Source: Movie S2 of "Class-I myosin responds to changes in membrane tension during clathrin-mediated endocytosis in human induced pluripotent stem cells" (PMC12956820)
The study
The authors tag endocytic and actin-related proteins at their own genes in human induced pluripotent stem cells (WTC10 line), film them live, and ask what the class-I myosin Myo1E does during clathrin-mediated endocytosis, partly by knocking out its gene.

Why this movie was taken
It is the control, with Myo1E intact, for comparison with a knockout movie. No treatment is applied. Four panels, left to right: AP2-RFP (endocytic coat marker), Dnm2-GFP (dynamin2, the vesicle scission factor), ArpC3-JF635 (a subunit of the Arp2/3 complex, which nucleates branched actin; HaloTag on one allele, labelled with JF635 dye), and a merge with AP2 magenta, Dnm2 green and ArpC3 cyan. Single channels are shown in grey. TIRF microscopy shows a thin layer at the bottom of the cells. One image per second for about 5 min (printed clock 00:00 to 04:59), played at 10 frames per second. Scale bar 5 µm according to the caption.

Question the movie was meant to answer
In control cells, where do the three markers appear at the bottom membrane, how long do their spots last, and how far do they move?

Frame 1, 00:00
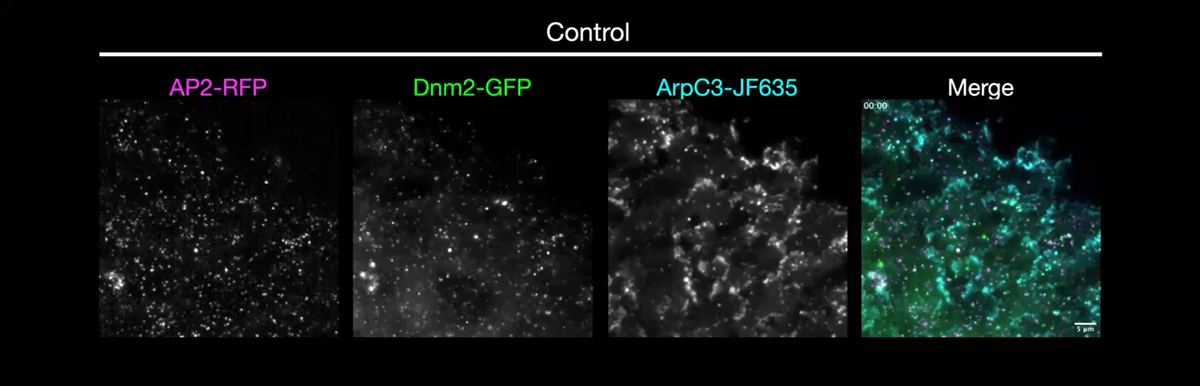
These stem cells are taking up bits of their own bottom membrane through clathrin-coated pits, and the single frame catches many pits at different stages. In work on other mammalian cells, AP2 binds membrane lipid and cargo and recruits clathrin. The coat then bends inward, and dynamin2 gathers on the narrowing neck and cuts it. In earlier work on stem cells tagged the same way, branched actin forms late and to one side of slow pits, while about 30% of pits finish without detectable ArpC3 (PMC9217951). Myo1E, a motor that can link actin to membrane, is present here but not labelled, so this control sets the normal positions, lifetimes and movements for judging the knockout.

AP2 marks about 300 separate, diffraction-limited sites across the adherent surface. Nearly half already carry a Dnm2 spot, far more than chance would give. Only about one in ten has an ArpC3 punctum, roughly twice chance, so most coats have no visible branched actin of their own. Dnm2 also gives a diffuse haze, probably a cytosolic pool near the membrane. ArpC3 fills ribbons and arcs, including ruffle-like ones at the free cell edge, so much of the branched actin serves protrusion or cortex. Closely packed AP2 and Dnm2 spots could be long-lived clathrin plaques or crowded pits; only time will tell.

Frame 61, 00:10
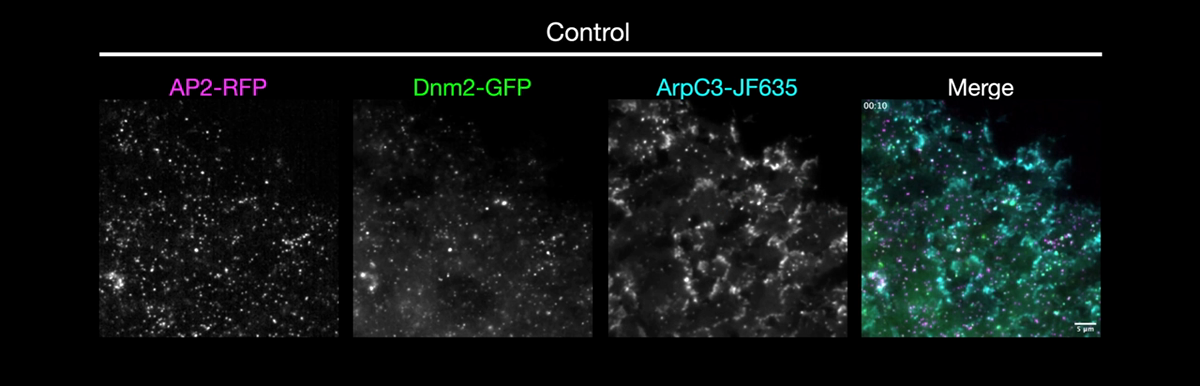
Over ten seconds nearly all clathrin coats hold their places, while dynamin2 and branched actin are already being exchanged. About nine in ten AP2 sites are still occupied, against seven in ten Dnm2 spots and eight in ten ArpC3 puncta, as expected if a coat lasts longer than the dynamin and actin that visit it. Ten seconds is too short to tell slow pits from plaques.

The brightest AP2 site in the cell interior carries strong Dnm2 but almost no ArpC3, and neither marker changes, so coat and dynamin together don't mean that scission is imminent. A nearby Dnm2-rich spot with little AP2 and no ArpC3 stays in place but loses about a third of its signal. The Dnm2 haze falls by only about a tenth, so bleaching alone can't explain this; dynamin is probably leaving a structure that may not be a coated pit.

ArpC3 ribbons shift and change outline, and the ring-like ruffle at the edge becomes less open, consistent with Arp2/3 networks growing and disassembling within seconds. The edge itself shows no clear net advance.

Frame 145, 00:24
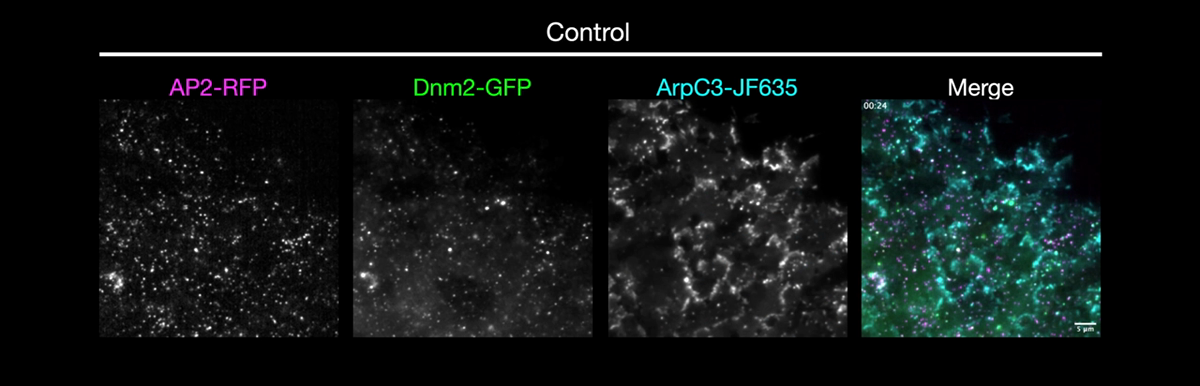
Dynamin2 now turns over at individual sites much faster than the coats: over these 14 seconds more than a third of the Dnm2 spots leave their positions, against about one in six AP2 sites and almost none of the bright ones. In the cell interior, one of two neighbouring small Dnm2 spots vanishes around 00:15 to 00:17 while its partner stays. Inward from the free edge, a spot that already has strong AP2 and some ArpC3 gains Dnm2 by about half toward 00:24. In other mammalian cells a brief dynamin burst followed by loss accompanies scission, but dynamin can also simply detach.

The brightest Dnm2 spot, near the edge, keeps its signal but creeps sideways, about a third of a micrometre since the start, together with an ArpC3 punctum at the same place and with almost no AP2. Its poor coat signal and its travel with branched actin make a clathrin plaque unlikely; it may be a membrane tubule or another dynamin-and-actin structure. The interior Dnm2 spot with little AP2 keeps dimming and is down by more than a third since the start.

The ArpC3 ring at the edge reopens without clear net advance, so its earlier narrowing was a reversible fluctuation of the branched network rather than closure.

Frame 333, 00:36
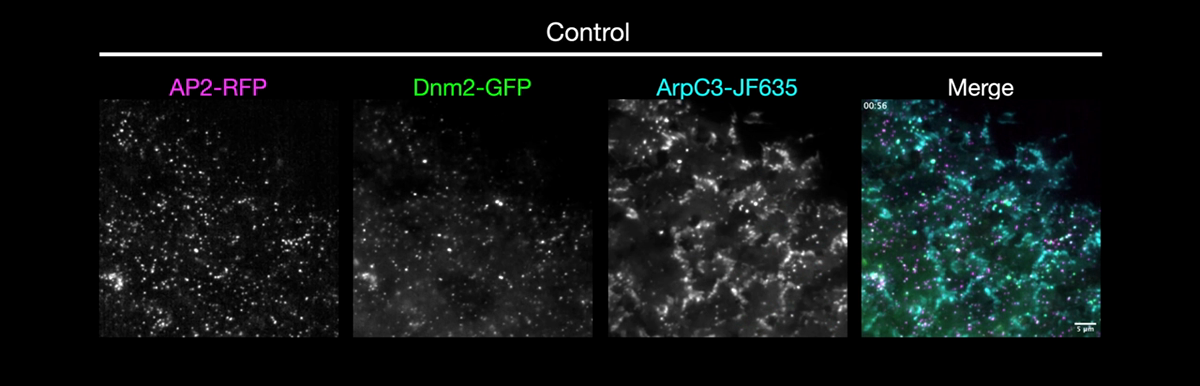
Coats are now being replaced as well as dynamin and actin: by 00:56, the printed time at the end of this interval, about four in ten of the AP2 sites present at 00:24 have left their positions. One short-lived site shows AP2 for about 23 seconds with Dnm2 on it and loses both just after 00:34, as a pit would on scission. Close to the cell margin a bright, persistent AP2 site gains roughly four times its Dnm2 and twice its ArpC3 by about 00:50. Dynamin and Arp2/3 building up together on a coat fits a late or stalled pit, and no loss follows yet.

Other branched actin patches have no coat. Inward from the edge an isolated ArpC3 punctum strengthens steeply by about 00:45 and then persists with neither AP2 nor Dnm2, so nothing marks it as a pit. The brightest Dnm2 spot beside it, also poor in AP2, has slid about a micrometre since the start with its ArpC3 punctum. A neighbouring Dnm2 spot strengthens severalfold after about 00:34, while another nearby weakens.

The ArpC3 ring thins and dims while an interior ribbon strengthens into a more continuous branch, so Arp2/3 is being redistributed locally, without clear edge advance.

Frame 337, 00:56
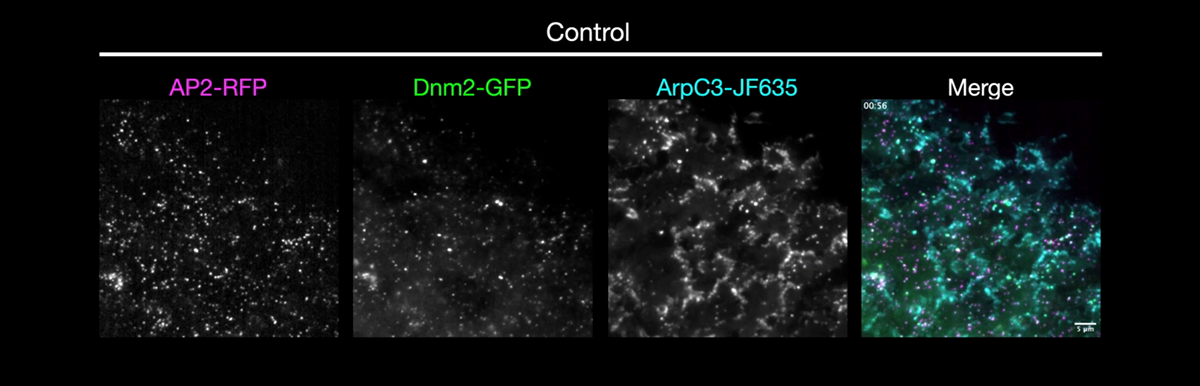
No new behaviour of the cells can be read from this step. Both merged images carry the printed clock 00:56 and show the same moment, so the unchanged coats, dynamin spots and actin ribbons in them don't mean that Arp2/3 has paused. The single-marker panels are at most one second apart. In the ArpC3 panel the diffuse haze within the cells drops by about a fifth while the puncta and ribbons keep their shape and strength, so this is probably a flicker in how deeply the cell is lit, not loss of Arp2/3 from the membrane.

The persistence of the bright Dnm2 group near the edge and of the ArpC3 puncta inward from it adds nothing useful to their lifetimes, and no scission can be inferred.

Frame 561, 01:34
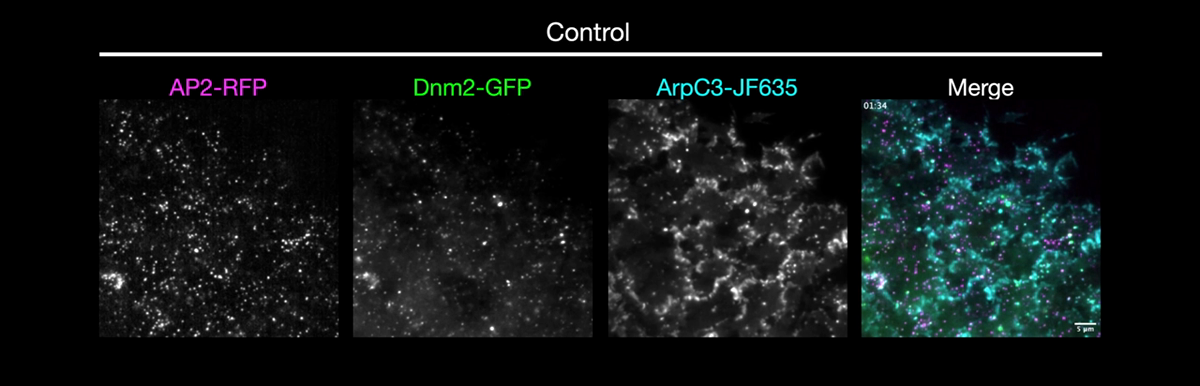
Coats turn over during these 38 seconds as well as dynamin and branched actin: about half of the AP2 sites present at 00:56 have gone from their positions by 01:34, and about two thirds of the Dnm2 spots. A tight row of AP2 sites outlasts this average, although some of its spots are exchanged, so it is probably a place where pits form repeatedly around a few stable coats. Dynamin within the row moves independently of the coat. At one row site Dnm2 falls by more than half within a few seconds around 01:08 while AP2 stays, so dynamin detaches there without the coat leaving. At the far end of the row two sites gain Dnm2 several-fold.

The brightest Dnm2 group begins as an elongated pair, but one partner weakens progressively until a single rounder spot dominates by 01:34. That spot has almost no AP2 yet keeps its ArpC3 and has stopped drifting, so it needn't be a pit. The isolated ArpC3 punctum beside it brightens further and barely moves.

At the free edge, a thin ArpC3 spike broadens into a pointed arch reaching slightly outward, probably Arp2/3 building a small ruffle or protrusion. Interior ribbons meanwhile reshape into scalloped arcs.

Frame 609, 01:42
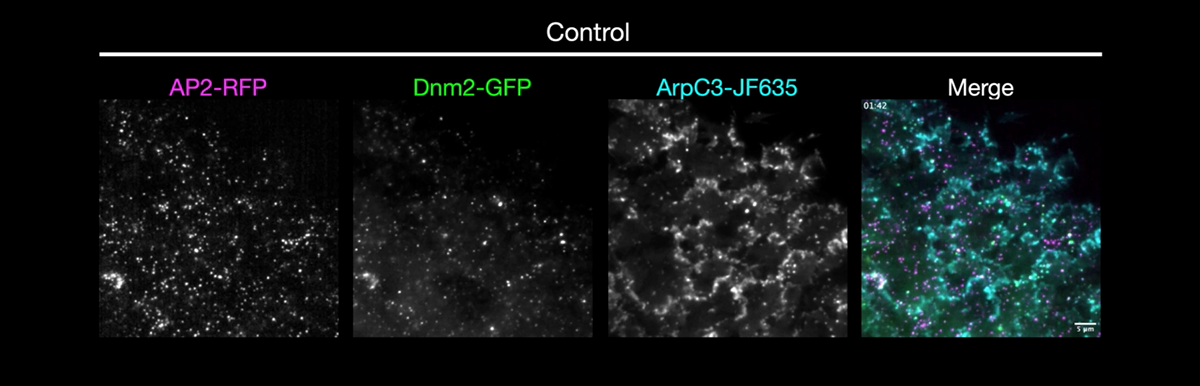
Over these eight seconds the coats hold still, with nearly all bright AP2 sites unmoved, while dynamin2 shifts between two neighbours at the end of the AP2 row. One loses about a fifth of its Dnm2 and the other, just beside it, gains about as much, both on coats that are still in place. Dynamin is therefore regulated coat by coat, even half a row apart.

The bright, AP2-poor Dnm2 spot that was dominant at 01:34 is essentially unchanged: its Dnm2 falls only about 5% by 01:42, and the smaller of two adjacent ArpC3 puncta, which lies on it, stays equally strong. The brighter, isolated punctum beside it also keeps its strength.

A compact group of small ArpC3 puncta enclosed by a curved ribbon keeps its spacing, so these actin patches are held in place, although their marker doesn't prove that they are pits. Around them, Arp2/3 ribbons change mainly in fine detail. The pointed arch at the free edge doesn't advance further, suggesting that its protrusion has paused.

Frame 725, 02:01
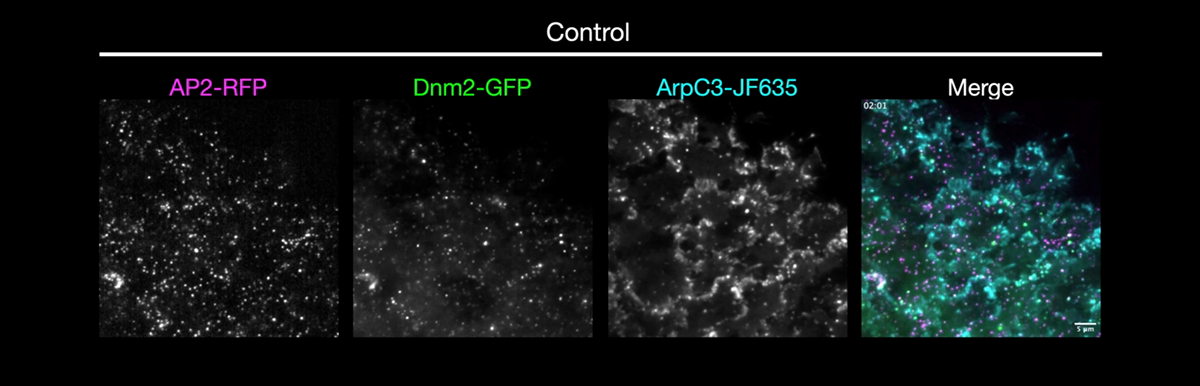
Dynamin2 and branched actin leave the brightest edge site together, while a new three-marker site matures nearby. The Dnm2 spot that was still strong at 01:42 loses more than half its signal by 02:01, and its ArpC3 punctum loses nearly half with a short delay. There was almost no AP2 to lose, so this is probably disassembly of a dynamin-and-actin structure rather than departure of a coated pit.

Farther inward a different Dnm2 spot roughly doubles over the interval. It sits on a moderate AP2 signal and an ArpC3 punctum and doesn't move, which fits a late pit with actin. At the end of the AP2 row, one site reaches its Dnm2 peak near 01:52 as a small ArpC3 signal peaks with it and AP2 declines, another pattern expected late in a pit's life. The row itself keeps its outline. The isolated ArpC3 punctum without AP2 or Dnm2 keeps its strength and place.

At the free edge, the pointed ArpC3 arch fades along its base and becomes a thin spike, so its paused protrusion is probably losing branched actin. An interior ArpC3 fringe opens into a fainter, loop-like network, while the neighbouring ring remains.

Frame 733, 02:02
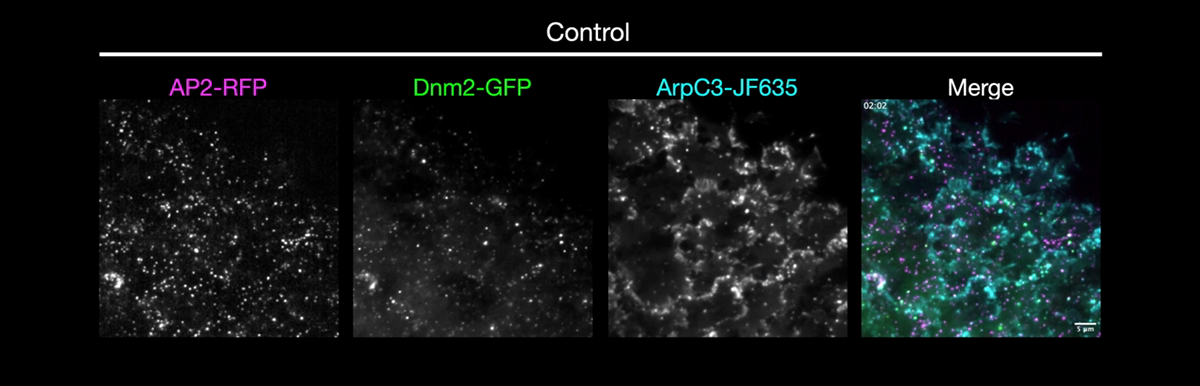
Nothing in the cells visibly turns over in this single second. The clock does advance, unlike at the repeated 00:56 frame, so the stillness is real: coats, dynamin and branched actin all change more slowly than one second here. The tight AP2 row, the dim Dnm2 group and the newer Dnm2 spot near it all hold their places, and no site clearly gains or loses dynamin.

Even the ArpC3 network, the fastest to change earlier, keeps its ring, its thin spike at the free edge, its enclosed group of puncta and the fine stripes of an interior patch. Arp2/3 subunits may still be exchanging within these structures, but any addition and loss are too small or too balanced to alter their shape. One image per second therefore looks frequent enough to follow the slower fading and strengthening described earlier, though scission itself could be quicker.

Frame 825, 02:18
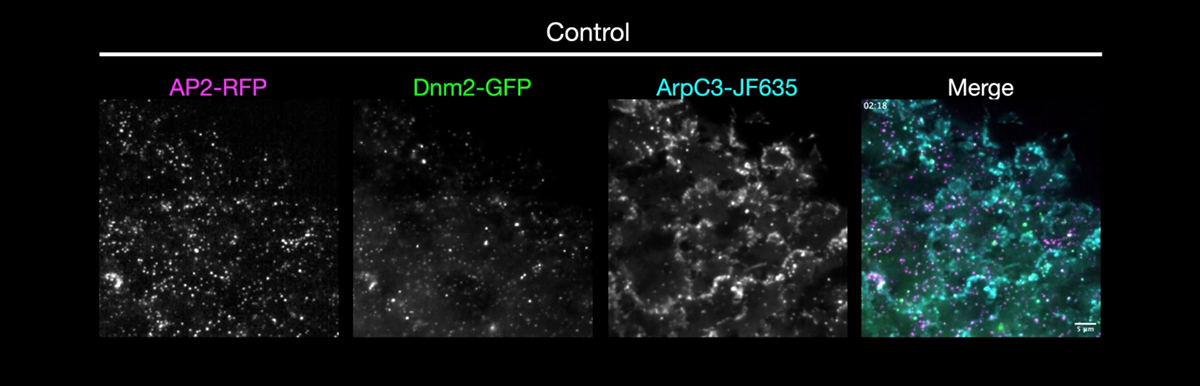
Two sites now go through the sequence expected when a coated pit finishes. Just inside the free edge, an isolated site carrying AP2, Dnm2 and ArpC3 loses dynamin first, then AP2 drops to nothing within about four seconds around 02:06, and ArpC3 fades over the next ten. Beside the tight AP2 row, a strong Dnm2 spot fades almost completely while its ArpC3 disappears and AP2 falls by about a quarter. The first is a good candidate for scission and vesicle departure; the second could be one pit leaving a site that keeps some coat.

Elsewhere dynamin persists: the interior three-marker spot gains Dnm2 and stays in place, and the outer end of the row still carries some, so these losses are local rather than bleaching.

Branched actin is redistributed rather than simply lost. The striped interior ArpC3 patch becomes slightly fainter, while the arched ribbon deeper in the interior thickens a little, probably through local Arp2/3 nucleation. Beside the row's ribbon, a chain of puncta carrying both ArpC3 and Dnm2 barely moves. At the free edge the ring persists and the spike thins slightly, without net advance.

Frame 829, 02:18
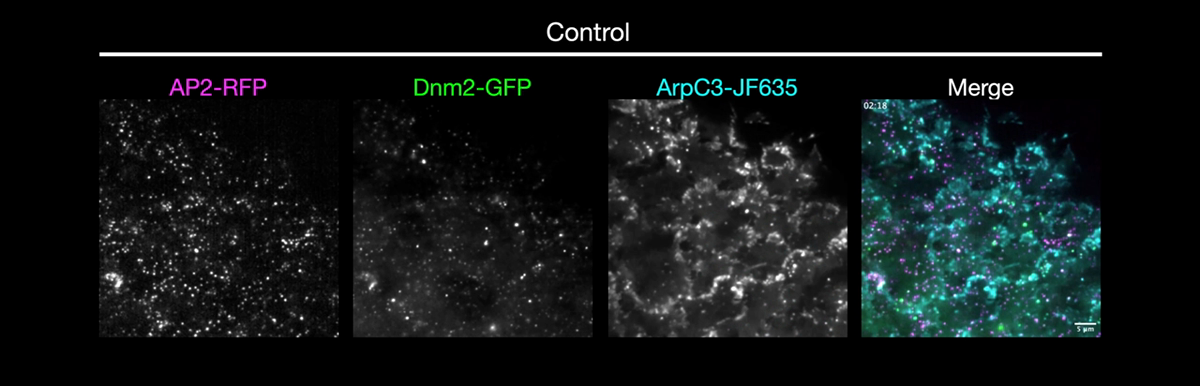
The cells show no new behaviour here, because both merged images carry the printed clock 02:18 and show the same moment, as at the repeated 00:56 frame. The ArpC3 ring at the free edge, the thin spike beside it, the thickened interior arch and the chain of puncta are all unchanged, although this network had visibly reshaped over the preceding 16 seconds. The single-marker panels are at most one second apart, and the only difference there is a brief rise in the diffuse ArpC3 haze inside the cells, which leaves the puncta and ribbons unchanged and so doesn't report new branched actin.

The unchanged AP2 row and Dnm2 spots add nothing useful to their lifetimes and don't mean that coats or dynamin have stalled. No scission can be inferred from this step.

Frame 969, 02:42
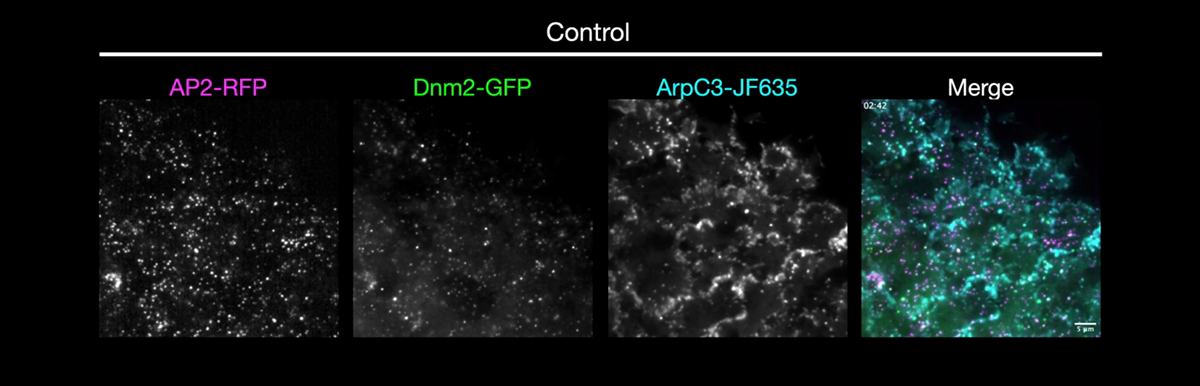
The interior three-marker site completes what looks like a pit's last stage. Dnm2 stays high there until about 02:31 while ArpC3 builds up to its own peak. Dnm2 and AP2 then fall together and are almost gone by 02:42, leaving the ArpC3 punctum still bright in the same place. Joint loss of coat and dynamin, with actin outlasting both, fits scission followed by slower disassembly of the actin patch; a vesicle leaving isn't itself visible. The spot hadn't moved for over a minute, so dynamin can wait long on a pit before it finishes.

Around it, more than a third of the AP2 sites present at 02:18 have been lost by 02:42. The tight AP2 row keeps its outline while the ArpC3 ribbon beside it strengthens and reaches more continuously toward the bright actin cluster at its far end. This closeness may be chance, since the row neither moves nor dissolves.

The chain of ArpC3 and Dnm2 puncta becomes sparser and more ribbon-like, so its earlier stability was temporary. Farther inward, a small ArpC3 arc brightens. At the free edge, a short spike grows from the ring from about 02:30, while the older thin spike fades, suggesting Arp2/3 activity shifts locally without clear net advance.

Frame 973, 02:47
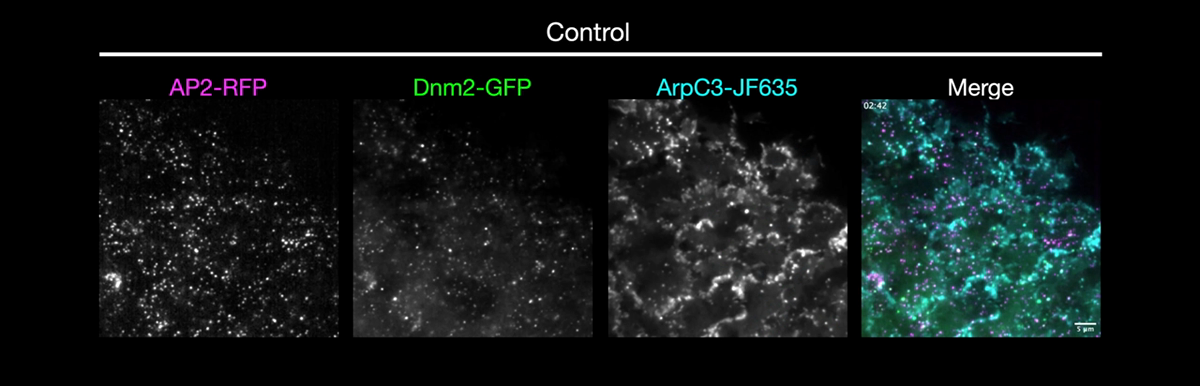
The cells show nothing new here, because both merged images carry the printed clock 02:42 and so show the same moment, as at the repeated 00:56 and 02:18 frames. The ring at the free edge with its short new spike, the small interior arc, the bright isolated ArpC3 puncta and the ribbon running toward the bright actin cluster all keep the same outline, although this branched actin had rebuilt visibly over the preceding 24 seconds. In the single-marker panels, at most one second apart, the diffuse Dnm2 and ArpC3 haze inside the cells rises briefly without any change in the spots, so it shouldn't be read as dynamin or Arp2/3 arriving at the membrane.

The AP2 row and the persistent ArpC3 puncta therefore gain no useful lifetime from this step, and it can't show how long the ArpC3 left at the site that has just lost its dynamin will last.

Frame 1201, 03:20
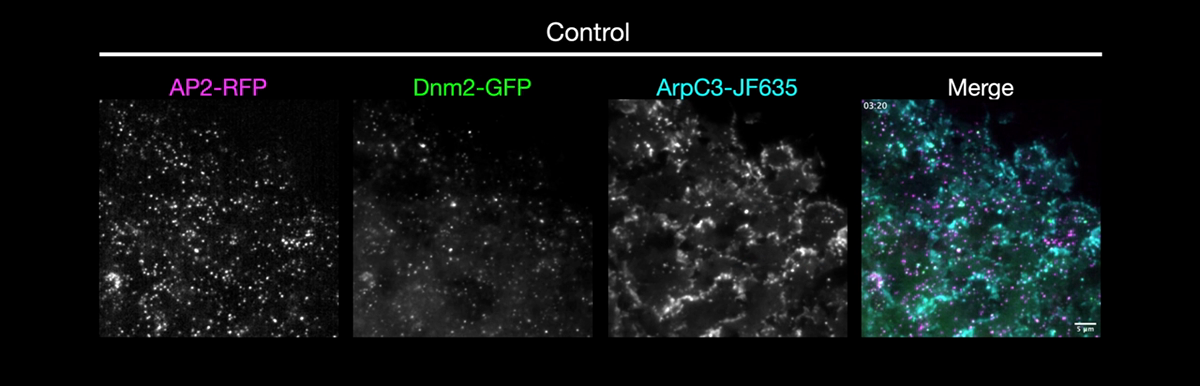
Coats keep being lost and replaced: about half of the AP2 sites present at 02:42 have left their positions by 03:20. Two losses look like finished pits. One site near the crowded AP2 cluster deep in the cell gathers Dnm2, then loses AP2 and Dnm2 together around 03:15; another near the free edge does the same shortly before. Neither has an ArpC3 punctum of its own, consistent with earlier evidence that many pits in these cells finish without detectable branched actin (PMC9217951). The ArpC3 left at the site that lost its dynamin before 02:42 fades within about 15 seconds.

The brightest interior AP2 site behaves differently. Its Dnm2 rises to a peak near 03:10 and starts to fall by 03:20, but its AP2 stays constant and its ArpC3 weak, so dynamin comes and goes on a lasting coat and this isn't scission. A smaller interior site gains Dnm2 and ArpC3 from about 03:00 and strengthens to 03:20.

The tight AP2 row loses the string of spots linking it to its outer end, though its core remains. The thick interior ArpC3 arch breaks into thinner, spotty segments, and at the free edge the ring persists without clear net advance.

